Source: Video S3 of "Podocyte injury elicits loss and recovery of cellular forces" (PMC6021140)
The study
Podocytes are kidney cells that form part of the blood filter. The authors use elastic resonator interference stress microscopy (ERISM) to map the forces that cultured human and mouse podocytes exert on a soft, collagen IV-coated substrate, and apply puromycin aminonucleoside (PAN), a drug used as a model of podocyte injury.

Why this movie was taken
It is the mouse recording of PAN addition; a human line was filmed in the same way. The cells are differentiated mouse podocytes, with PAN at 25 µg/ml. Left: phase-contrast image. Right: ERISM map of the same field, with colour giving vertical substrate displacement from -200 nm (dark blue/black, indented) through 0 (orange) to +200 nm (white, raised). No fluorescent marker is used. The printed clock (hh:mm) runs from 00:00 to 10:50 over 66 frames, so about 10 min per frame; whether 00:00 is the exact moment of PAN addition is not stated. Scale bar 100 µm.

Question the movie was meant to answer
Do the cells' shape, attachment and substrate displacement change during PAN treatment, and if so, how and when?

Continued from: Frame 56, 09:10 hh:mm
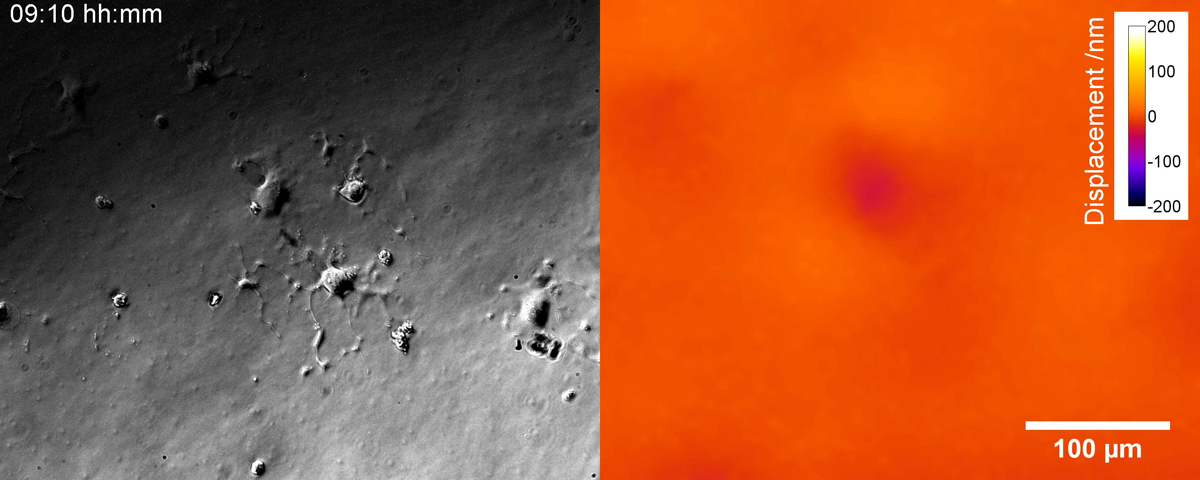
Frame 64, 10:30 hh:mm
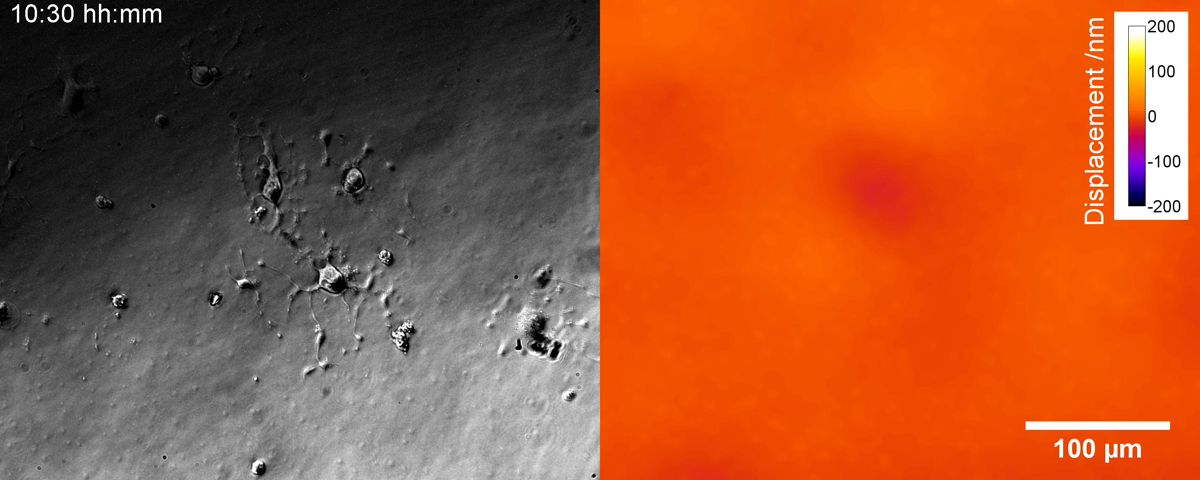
The podocytes are in the end state of the injury: nearly unloaded bodies still tethered by remnants. The central cell completes its collapse only now, shrinking to a small, sharp-edged body among beaded, branched strands, mostly after 09:40, with no matching step in its pit. The pit instead shallows smoothly from about 30 to 20 nm and spreads from about 50 to 57 µm across, much wider than the body above it. A depression that relaxes slowly and broadens without uplift, whatever the cell above does, is more likely incomplete recovery of the substrate than remaining grip.

The right-edge cell's domed body turns granular and irregular by 09:40 and shrinks toward the refractile bodies beside it, with no new imprint. The right-hand neighbour and the lower cell become smoother and more compact. Cortical contraction therefore probably continues without firm adhesions to transmit it, although blebbing or cell death is possible and cannot be identified without a marker. The strands are probably retraction fibres, which would explain why force is lost without full detachment.

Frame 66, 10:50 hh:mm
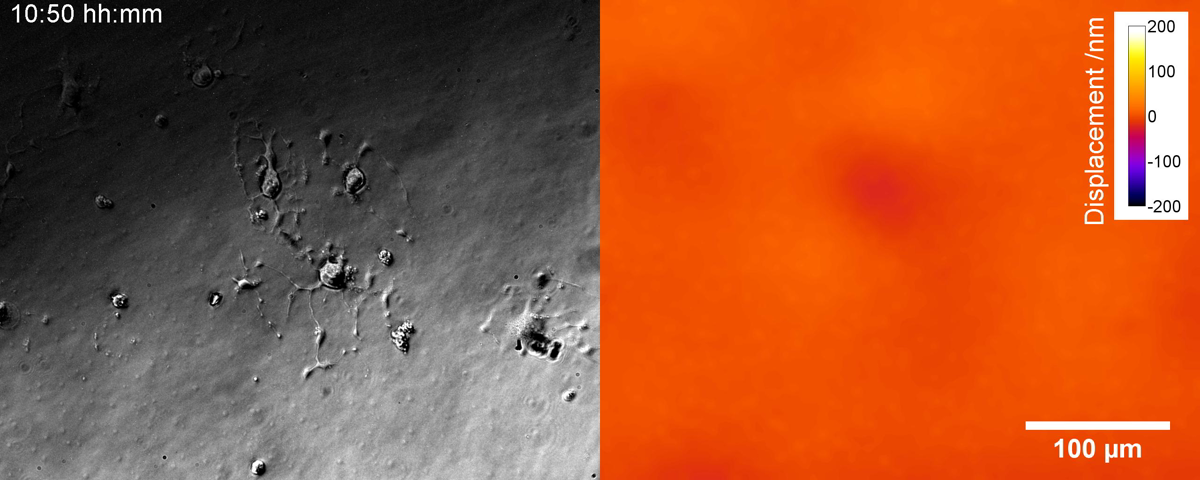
The podocytes have settled into a tethered, almost force-free state, with no sign that grip is recovering in these last 20 min. The depression under the central cell stays broad at about 20 nm, without clear uplift, and no new indentation appears elsewhere. In the companion human recording a similar shallow depression stays behind as the cell moves off it, so what remains here is probably slow substrate recovery rather than grip. The lower cell's body goes from angular to rounder while its beaded strands stay in place, as expected if cortical tension continues with little adhesion to oppose it. Around the right-edge cell, the granular flank loosens outward and branched strands on its outer side change shape, without any imprint. This could be weak protrusion, blebbing or breakdown of the cell, so not all activity has stopped.

Over the whole recording, early retraction and rising, concentrated force gave way after about 02:30 to unloading, abrupt in several cells between 03:20 and 04:20, and in most cells the collapse followed. That order suggests PAN undermines mechanical coupling before shape, but without an untreated control or a known addition time, causation remains probable.

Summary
Podocytes hold onto their substrate by coupling actomyosin tension to integrin adhesions. ERISM reads the vertical part of that force as indentation under the cell body, with uplift near pulling adhesions. At 00:00 the cells were thin and spread, with several pits of roughly 35-85 nm under most of them and one of about 135 nm. They then pulled in their margins while pressing harder, so the field's indented volume nearly doubled by 02:30. The central cell passed the map's 200 nm limit by 02:20, while its neighbours gained and lost load separately. The uppermost cell, the right-hand neighbour and the lower cell unloaded mainly between 03:20 and 04:20, several dropping in the same 10 min, and were nearly flat by 05:10. The edge cells faded mainly from 05:10 to 06:30. The central cell weakened from about 06:00 and fell fastest at 07:50-08:30. Cell bodies collapsed among beaded strands, probably retraction fibres. By 10:50 they remained tethered over an almost flat substrate. Failing adhesion, with some cortical contraction left, is likely, but lost stress fibres could contribute: in other work PAN shortens podocyte focal adhesions and removes central actin bundles (PMC3572151).

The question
Yes: shape, substrate displacement and probably attachment all change. Margins retract early, and force rises until about 02:30. Indentations then disappear cell by cell, with several faint at 04:10, only the central one strong at 07:50, and a broad remnant of about 20 nm at 10:50. Final collapse mostly follows unloading, although narrowing began earlier and a gap opened in the right-hand cell before its force fell. Full detachment is not seen; attachment is inferred from retraction and lost force, because no adhesion marker is used. The movie answers what changes and when on its own clock clearly, but whether PAN causes it only partly: it has no untreated control, and the time of drug addition is unknown, although a sudden optical change at 00:30 hints at dish handling then. The study's washout recording of this same field adds support, since indentations return under the left- and right-edge cells from about 2 h on its clock.

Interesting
1. The central cell passed 200 nm as its neighbours weakened, and failed about four hours after them. High tension on firm adhesions might delay failure, or this cell may simply differ. The timing is clear; the cause is a guess from one cell. In the companion human recording one strongly pressing cell also held until about 6 h, then lost most of its load within an hour. Many cells could be ranked by starting force, with myosin activity raised or lowered.

2. The right-hand and right-edge cells changed shape or moved inward with almost no imprint. Cortical contraction may outlast its coupling to the substrate. I am moderately sure, since ERISM misses purely sideways force. Live paxillin and myosin reporters with in-plane traction maps would separate lost adhesion from relaxation.

3. The last depression under the central cell is broad, lacks clear uplift, and shallows and widens smoothly through the final collapse. It is probably slow substrate recovery: in the human recording a similar depression stays behind as the cell moves off it. Small late indentations should therefore not be counted as grip. Removing a cell while mapping would give the recovery time.

